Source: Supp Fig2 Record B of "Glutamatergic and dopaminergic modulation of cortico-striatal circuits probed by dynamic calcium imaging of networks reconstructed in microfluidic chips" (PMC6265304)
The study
The authors culture embryonic mouse cortical and striatal neurons in separate chambers of a microfluidic chip. Cortical axons grow one way through microchannels onto the striatal neurons. Calcium activity is recorded while drugs are perfused into one chamber.

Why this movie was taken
It belongs to a pair (B, C) cited for the test of GluN2B-containing NMDA receptors, using ifenprodil or RO256981 (10 µM) in the striatal chamber, with cortical neurons stimulated by bicuculline/4-AP/nimodipine. The text does not say whether B is the recording before or during an antagonist, nor which drug or chamber is shown. Cells, about 18-19 days in vitro, are loaded with Fluo4-AM, which brightens when calcium rises; the display looks pseudocoloured (dark blue low, yellow-white high), though no colour key is given. Single panel. The methods give 5X epifluorescence, one image per 500 ms; playback timing and scale are not stated for this file.

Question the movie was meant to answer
How does calcium activity in the imaged cells vary over time, and how is it coordinated between cells, in this test of GluN2B receptors?

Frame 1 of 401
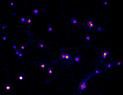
The cells here are cultured mouse neurons, either cortical or striatal, since the chamber is not identified. In this chip, cortical axons release glutamate onto striatal neurons, most of which are GABAergic projection neurons that do not excite one another and so depend on cortical drive. Glutamate opens AMPA receptors, and the depolarisation lifts the magnesium block of NMDA receptors. Calcium then enters through these and through voltage-gated channels, and Fluo4 reports the rise. Bicuculline removes GABA-A inhibition and 4-AP blocks potassium channels, so cortical neurons fire in bursts, while nimodipine closes L-type calcium channels. GluN2B-containing receptors pass slow, prolonged currents, and ifenprodil or RO256981 tests how much of the striatal response depends on them.

About two dozen scattered cell bodies are visible, and they differ widely in Fluo4 signal, a few being much brighter than the rest. A faint curved strand, probably a neurite or bundle, links several neurons. Cells this bright could be in mid-transient, or could simply hold more dye or have chronically raised calcium, as stressed cells do. One frame cannot separate these, nor say whether even the dimmer cells are at rest. If the network is being driven, the cells should rise together and then decay over seconds.

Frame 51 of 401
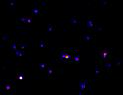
The neurons are firing together in repeated network bursts: after the transient already under way at frame 1, three more shared bursts begin at frames 9, 30 and 43. Calcium in most cells is still partly raised when the frame-9 burst arrives, falls to a low by frame 29, peaks again near frame 33, and has only partly cleared when the next burst follows. It is now falling once more.

Each rise takes 1 to 4 frames and the decline longer, as expected when a burst of spikes and synaptic input lets calcium in quickly and pumps and exchangers clear it slowly, with Fluo4 unbinding adding some lag. Short gaps of about 8 or more and 13 frames alternate with a 21-frame rest, so the bursts may come in pairs. Synchrony across unconnected-looking cells suggests common glutamatergic drive, either among cortical neurons or from cortical axons onto striatal cells.

The central and right-hand neurons barely fall in the first gap and clear slowly during the longer rest, probably because they carry a larger calcium load. One cell at lower left barely changes, probably with chronically high calcium or a near-saturated signal. NMDA receptors probably contribute, but GluN2B's share cannot be read from one recording.

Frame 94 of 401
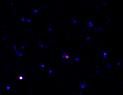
The network has fired another pair of bursts and has then rested. Calcium is low in most neurons at frame 62, jumps in all the responsive ones at frame 63, is nearly back down by frame 72, and jumps again at frame 73 to at least the same height in most of them. These onsets are only 10 frames apart, after a 20-frame gap, so the pairing seen before continues. In other bicuculline-treated cortical cultures, network spikes also come in series; modelling there attributes the repeats to synaptic facilitation, each spike's end to synaptic depression, and the longer silences to slower cellular adaptation [PMC3795681]. Those series are faster, so the parallel is only a guess here.

Even the bright central neuron, barely affected by the earlier gaps, loses nearly half its signal between frames 76 and 92, as its calcium keeps clearing with no new burst. The neurite strand lights up with each burst but is lost by frames 70 and 80, while many somata remain raised. Thin processes may clear calcium faster, though their weaker signal may simply drop below detection. The constantly bright lower-left cell still does not follow. At frame 94 several somata edge upward together, so the rest may be ending.

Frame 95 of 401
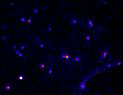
The network is igniting another burst: calcium, which edged up at frame 94, now rises steeply in most responsive neurons, and the neurite strand reappears from the lower-right soma to the cells near the right edge. This ignition comes about 21 frames after the second burst of the last pair, close to the 20 and 21 frames of the earlier long rests. That fits a network that recovers from transmitter depletion and after-hyperpolarisation before recurrent excitation can restart it, or striatal cells following such a cortical rhythm.

A shared rise within one or two frames is far faster than the decay and points to spikes spreading through synapses, not to a slow calcium wave. Spikes would open voltage-gated channels in somata and neurites alike, with NMDA receptors probably adding calcium at synapses. Which cell led cannot be resolved. A diffuse glow also appears between the somata, probably calcium entering unresolved fine neurites. Recruitment is uneven: one upper-left neuron has gained little so far, and the constantly bright lower-left cell still does not follow. Whether this frame is the peak is not yet clear.

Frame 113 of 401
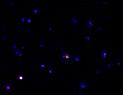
The network fires twice in quick succession and then falls quiet. Calcium keeps rising after frame 95 to a peak in most somata near frame 98, falls until frame 103, climbs again from frame 104 to a second peak near frames 105 to 107, and is low in most cells by frame 113. The two onsets are about 10 frames apart, like those at frames 63 and 73, so paired bursts separated by rests of about 20 frames are now a repeated pattern.

The short gap suggests that excitation can reignite before transmitter stores and after-hyperpolarising currents fully recover, perhaps aided by facilitation. The right-hand neuron and the brighter lower-central cell peak lower the second time, consistent with partial synaptic depression, but the corner and upper-right neurons reach nearly the same level, so depression is not strong across the network.

The strand loses most of its signal within 3 frames after frame 98 while somata stay raised, supporting faster clearance in thin processes, or a detection limit. The central neuron stays bright even at frame 113, probably through slower clearance or a greater calcium load.

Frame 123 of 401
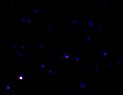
The network stays silent and its neurons finish clearing the calcium from the double burst. The central neuron falls most between frames 113 and 118, then levels off with most other cells through frame 123. Pumps and exchangers extrude calcium fastest while it is high, so a decay that slows into a plateau is what clearance without new influx should look like. The central neuron clears only a few frames later than its neighbours, which favours a larger calcium load or somewhat slower removal. Its remaining excess brightness probably reflects more dye, or calcium still being cleared.

No responsive cell shows a clear transient of its own during this pause, so calcium entry here seems tied to shared network drive, although single spikes could go undetected. At 19 frames after the second onset, the silence is already about as long as the 20 to 21 frames that followed the earlier pairs, so the long rest looks like a regular part of the pattern, perhaps set by adaptation that builds up across two bursts. The constantly bright lower-left cell is unchanged.

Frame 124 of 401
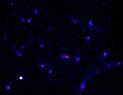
The network ends its silence with another burst: within one frame, calcium rises in most responsive neurons across the field, and the neurite strand lights up along its length between the lower-right soma and the cells near the right edge. Near-simultaneous onset in soma and strand fits spikes opening voltage-gated calcium channels throughout the cell, on top of synaptic glutamate input. No cell visibly leads, although video compression may sharpen the step.

This onset comes 20 frames after the second burst of the last pair and 30 after the first, matching the earlier rests of 20 to 21 frames. The rhythm is therefore better described as pairs recurring about every 30 frames than as single evenly spaced bursts. If the pattern holds, a second burst should follow within about 10 to 13 frames.

Responses are uneven: the central neuron has gained only part of its usual signal, some faint cells have hardly changed, and the constantly bright lower-left cell still does not follow. The peak may lie ahead.

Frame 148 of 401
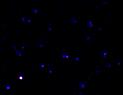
The network completes a single burst and goes quiet again, breaking the pairing. Calcium peaks in most responsive neurons near frame 128, with the neurite strand already high from frame 125, falls sharply by frame 132 and is low by frame 140. No second burst follows, so pairing is not a fixed part of each cycle. This burst is longer than the second bursts of the last two pairs, so it may have built up more depression or adaptation, but that is a guess.

The central neuron becomes very bright by frame 128 and then takes about 9 frames to lose half its rise, against 3 to 6 in most other cells; its immediate neighbour has already faded by frame 133. The prolonged signal is therefore largely specific to this cell, through longer firing, a larger calcium load or slower removal. Longer NMDA receptor current is possible, but cannot be separated here.

At 24 frames after onset the silence holds, already longer than any earlier gap between bursts.

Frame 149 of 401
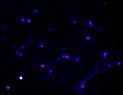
The network ignites again: within one frame, calcium rises in most responsive neurons and along the neurite strand from the lower-right soma to the cells near the right edge. A neuron in the upper right that was almost undetectable at frame 148 is now clearly bright, while the central pair and the right-hand neuron gain more modestly, as expected if this is only the start of the rise. Faint processes also appear beside the central pair and the right-hand neuron, so spikes probably carry calcium entry into neurites well beyond the main strand.

This onset comes 25 frames after the last, the longest interval so far, against 10 to 13 within pairs and 20 to 21 between them. The timing is variable rather than clock-like, which fits a network that slowly regains excitability until chance spikes trigger recurrent excitation. The same neurons and strand are recruited again, suggesting stable wiring. One upper-left neuron has gained little, and the constantly bright lower-left cell still does not follow.

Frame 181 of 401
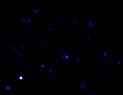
The network finishes the burst begun at frame 149, fires another and is quiet again. Calcium is low in nearly all neurons by frame 165, rises in the same cells and neurite strand at frame 168, peaks near frame 171 and is mostly cleared by frame 181. The two onsets are 19 frames apart, against 25 before. Both bursts are single, so the earlier pairing has now been absent for three bursts. The shorter interval may reflect faster recovery of excitability or chance ignition.

By frame 154 the strand has faded while the central neuron has brightened well beyond its frame-149 level. Thin processes probably clear early influx quickly, whereas this soma accumulates calcium through continued firing or synaptic current. After the second burst it again outlasts its neighbours, remaining bright at frame 176, so the prolonged response is reproducible.

The constantly bright lower-left cell stays fixed, yet the neuron nearest the corner beside it follows both bursts. Local loss of network drive is therefore less likely than near-saturation or poor health in that one cell.

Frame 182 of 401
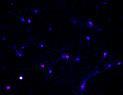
The network fires again after only a short rest. Within one frame calcium rises in the upper-left pair, the right-hand neurons and the cell just below the bright upper-right neuron, and the neurite strand lights up from the lower-right soma toward the cells near the right edge. This onset comes 14 frames after the last, following gaps of 25 and 19, so the interval has shortened twice in a row. The early pairs showed that gaps of 10 to 13 frames also occur without any lasting trend. Recovery may be getting faster, or accumulating depolarisation may be lowering the threshold for recurrent excitation; drug timing is unknown.

Recruitment is uneven in this first frame: several upper neurons have not yet clearly risen, probably because their input is weaker or slightly later, or because they spike too little for Fluo4 to detect. The constantly bright lower-left cell is unchanged. Compression may sharpen this step, and the peak probably lies ahead.

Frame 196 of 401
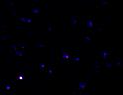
The network completes one brief burst and falls silent again. Calcium peaks in most neurons near frame 184, the neurite strand is almost lost by frame 187, and most somata have cleared by frame 191, with little change after that. This slowing decline again fits extrusion without new influx, and the early loss of the strand repeats the soma-neurite difference seen in earlier bursts.

The upper neurons that lagged at frame 182 brighten within one or two frames, so weak or slightly later input does recruit them.

The central neuron again outlasts its neighbours, but its peak is lower than in the previous bursts and its calcium drains gradually between frames 188 and 192. Most other cells, including the corner and upper-right neurons, reach at least the level of the previous burst although the rest was shorter. Less replenished transmitter is therefore an unlikely general explanation; the central cell's own firing or calcium load has probably changed. Fourteen frames after onset, no new burst has begun, so further shortening of the interval is not yet supported.

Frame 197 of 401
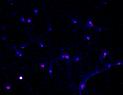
The network ignites again: within one frame, calcium rises in most responsive neurons across the field, and the neurite strand refills from the process below the lower-right soma up toward the cells near the right edge. This onset comes 15 frames after the last, almost the same as the 14 before it. The interval has therefore shortened from 25 through 19 and now seems to hold near 15, so excitability probably recovers faster than it did. Greater background excitation or a changing drug level could do this, but neither is visible.

The lower-central neuron lights up with a process reaching toward the central pair, suggesting that spikes also invade its neurites. The neuron nearest the lower-left corner rises too, while its constantly bright neighbour still does not follow. The central neuron has gained little so far, but it usually takes 3 to 4 frames to peak, so this is not yet evidence of weaker recruitment. Compression may exaggerate the faintest changes.

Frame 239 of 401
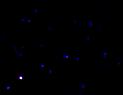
The network fires two more shared bursts after finishing the one begun at frame 197, and is now in a deep quiet phase. Most neurons have cleared by about frame 208; calcium rises again at frame 214 and peaks near frames 215 to 217, is low by frame 224, and rises once more from frame 226, peaking near frames 228 to 229 before clearing. The onsets are 17 and then 12 frames apart, so the interval fluctuates around 15 without steady further shortening.

After the shortest of these rests, the frame-226 burst still brings the upper-right, lower-right and corner neurons to about the same peak as before, so 12 frames is enough for most of the network to recover. By frame 232 many somata are still raised but the strand is barely visible, repeating its early loss.

The central neuron peaks with its neighbours near frame 200 but drains more slowly, remaining bright at frame 204. Most cells reach their lowest level yet after a one-frame, field-wide drop at frame 237; a step that abrupt is more likely to come from the recording than from calcium clearance.

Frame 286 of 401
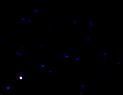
The network fires two more shared bursts and then enters a longer rest. Calcium rises from frame 244, peaks near frame 247 with the neurite strand lit, and is low by frame 255; it rises again at frame 262, peaks near frame 266, and is mostly cleared by frame 278. Both onsets come 18 frames after the one before, slightly slower than the run near 15. At frame 286 no burst has followed for 24 frames, so the faster rhythm has ended. Chance ignition or slower recovery of excitability could explain this.

The upper-right neuron and the strand peak lower than at frames 227 to 229, while the corner neuron changes little. Since these bursts followed ordinary rests, depletion is not an obvious cause; fewer spikes, dye bleaching or the recording step at frame 237 may contribute.

At frame 270 the strand is nearly gone, but the central, lower-central and corner neurons stay raised, so slow decay is not unique to the central cell. With longer rest, the central neuron dims far below its frame-239 level, close to its neighbour. Much of its earlier excess brightness was therefore probably calcium still being cleared, with bleaching perhaps adding to the loss. The constantly bright cell shows no transient.

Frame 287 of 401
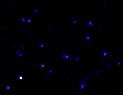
The network ends its longer rest with another shared burst: within one frame, calcium rises in the upper-left pair, both upper-right neurons, the right-hand neuron and the lower-right soma, and the neurite strand faintly reappears between that soma and the cells near the right edge. A neuron left of the central pair goes from almost undetectable to clearly bright. This onset comes 25 frames after the last, equal to the longest interval so far, which ended at frame 149. The shortening was therefore reversible and probably not a one-way effect of drug or dye damage.

The central neuron, which has cleared to its lowest level, jumps at once to well above its resting signal, while its immediate partner to the right changes little and the constantly bright cell stays fixed. Prompt recruitment from a low baseline suggests that its apparently weak onsets earlier were partly hidden by calcium left from previous bursts. If recovery of transmitter limits burst size, this burst should load more calcium than those after shorter rests; its peak is not yet visible.

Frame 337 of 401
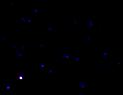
The network completes a long burst, rests, and then fires a pair. After the frame-287 onset calcium goes on climbing until about frame 293, and most cells stay raised 1 to 3 frames longer than in the two bursts before, though peaks are only slightly higher. A longer rest may thus allow firing to last longer rather than harder. The neuron below the bright upper-right cell peaks early and fades first, while the corner, lower-central and central neurons gain calcium to the end. Most responsive neurons are low by frames 304 and 312.

Calcium rises again at frame 313, 26 frames after the last onset, peaks near frame 316 and is largely cleared by frame 322. A second burst ignites at frames 323 to 324, about 10 frames after the first, and most cells have cleared by frame 337. The pairing of the early movie has therefore returned. The upper-right neuron and the dimmer lower-central neuron rise higher in the second burst and the corner neuron slightly less, so short-term depression after the first burst is weak, and facilitation may help reignite the network. The constantly bright cell shows no transient.

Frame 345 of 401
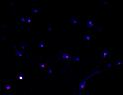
The network stays quiet through frame 344, then ignites another burst within one frame. Calcium rises together in the upper-left pair, the upper-right neurons, the central pair, the right-hand neuron and the lower-right soma, and the neurite strand reappears toward the cells near the right edge.

No responsive neuron shows a calcium build-up beforehand. Whatever recovers between bursts, probably transmitter stores and membrane excitability, is therefore invisible to Fluo4 until spiking becomes collective, though sparse single spikes could be missed.

This onset comes 22 frames after the second burst of the last pair and 32 after the first. The early pairs were followed by similar rests of 20 to 21 frames, so what resets the network seems to run from the second burst, as expected if adaptation adds up across the pair.

The corner neuron rises at once here, as it did at frame 287 before peaking late, so its late peaks probably reflect continued calcium loading after prompt recruitment. The constantly bright cell still does not follow.

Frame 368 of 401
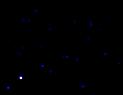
The network completes one brief burst and is quiet again as its neurons clear calcium. Most responsive cells brighten further by frame 349, fall sharply by frame 353 and are mostly low by frame 357, with only slow decline through frame 368. The neurite strand is largely lost by frame 352, leaving a faint spot along it that may be a small soma, while the corner and lower-central neurons stay raised longest, probably from a larger calcium load or slower extrusion.

The central neuron instead fades with its neighbours by frame 353, so its prolonged response is not a fixed property. The frame-124 burst followed a pair after a similar rest of 20 frames, yet that cell then rose to about twice the present peak and took about 9 frames to lose half its rise. Rest time alone therefore does not set its response. Its peaks and resting signal have both fallen since, so a smaller calcium load per burst, less firing or bleached dye could all shorten the visible tail.

No new burst is visible 23 frames after onset, within the range of the recent long rests. The constantly bright cell shows no transient.

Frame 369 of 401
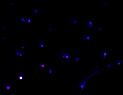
The network ignites again: within one frame, calcium rises in the upper-left pair, the upper-right neurons, the central pair, the right-hand neuron and the lower-right soma. This onset comes 24 frames after the last, close to the 22 to 26 frames of the other long rests since frame 262. The preceding burst was single, yet the wait was no shorter than after the pair, which again suggests that ignition timing and the amount of preceding activity are only loosely linked.

The neurite strand refills brightest beside the lower-right soma and fades with distance. Spikes cross such a distance in milliseconds, so this gradient probably reflects a thinning process or less dye, not calcium spreading outward.

Recruitment in this first frame remains selective but repeatable: the neuron left of the central pair jumps from almost undetectable, as at frame 287, while the topmost upper-left neuron barely gains and a dim neuron to the right of the upper-left pair has not yet risen. The constantly bright cell is unchanged, and the peak probably lies ahead.

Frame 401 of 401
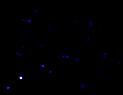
The network completes the frame-369 burst, rests, and fires one more before the recording ends. Calcium peaks near frame 374, is mostly cleared by frame 380 and reaches its lowest near frame 388. A slight shared rise at frame 390 is the start of the last burst: at frame 391 most cells jump, they peak near frames 393 to 395, and they are largely cleared again at frame 401. This onset comes 21 frames after the last, slightly shorter than the recent 22 to 26.

The topmost upper-left neuron and the dim one beside the pair both brighten by frame 374, so they are recruited, but later or more slowly than their neighbours. At frame 396 the spot along the strand still shines while the strand is nearly absent, supporting a small soma that holds calcium longer than the process.

Coordinated bursting thus persists to the end with variable intervals, and the same neurons take part throughout, although the central neuron's transients are now less than half their height at frame 128. From this recording alone, GluN2B's contribution remains unresolved. The constantly bright cell never shows a clear transient.

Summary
These cultured neurons, cortical or striatal, behave as a coupled network. Shared synaptic excitation, probably glutamatergic, makes them spike together; calcium enters, Fluo4 brightens, and pumps and exchangers then clear the calcium. Most cells already have raised calcium at frame 1. Twenty-two further shared bursts then begin, at frames 9, 30, 43, 63, 73, 94, 104, 124, 149, 168, 182, 197, 214, 226, 244, 262, 287, 313, 323, 345, 369 and 390. Onsets are 10 to 26 frames apart, about 18 on average. Up to frame 104 the bursts come in pairs 10 to 13 frames apart (at least 8 for the first), with rests of 20 to 21 frames between. They are then mostly single: 12 to 19 frames apart from 149 to 262 and 21 to 26 afterwards, with one more pair at 313 and 323. If each movie frame is one 500 ms image, the intervals span about 5 to 13 s. Most of each rise takes one to five frames and begins across the field within one or two, while decays take longer, especially in some somata.

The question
The movie answers the descriptive part clearly and the GluN2B part not by itself. Calcium varies as repeated, shared transients separated by quiet periods of variable length. Coordination is strong: nearly every responsive cell takes part in every burst, and none shows a clear transient alone. Amplitudes and decay times differ between cells, and one constantly bright cell never shows a clear transient. Any GluN2B block present did not abolish bursting. In the paired Record C the same field shows occasional shared transients too, but far weaker and mostly shorter, visible in only a few neurons, although the constantly bright cell is only about a tenth dimmer. A weaker network response in C would fit a block of GluN2B receptors, since in other cortical cultures NMDA receptors sustain bursts that AMPA receptors start [PMC6742722]. But the order, drug and chamber are not stated, and bleached dye, focus or the display scale could also lower the signal.

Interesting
First, bursts pair early, become single, then pair once more, and neither height nor duration clearly follows the preceding rest. Second bursts of pairs are often nearly as large as the first. In bicuculline-treated cortical cultures, facilitation may promote repeats, synaptic depression end each burst and slow adaptation impose long silences [PMC3795681]; the series there are faster. I am sure of the timing and unsure of the cause. Electrode recording during perfusion would test it.

Second, the central neuron starts near its highest level, decays slowly early on, and later fades with its neighbours. Its peaks fall by more than half, while several other cells lose much less. It could have been clearing a large calcium load, firing less, or losing dye unevenly. A ratiometric dye with patch recording, before and after ifenprodil, would separate these.

Third, the neurite strand and a few somata, such as the lower-right one, reach most of their height in one frame, while the corner and lower-central neurons go on climbing for 2 to 6 frames. The strand also fades before many somata, as by frames 101 and 187. The strand may therefore track firing while large somata accumulate calcium; in cultured hippocampal neurons dendritic signals also rise faster and stay smaller than somatic ones [PMC9795003]. A detection limit could explain the strand's early loss. Faster, higher-magnification imaging would decide.

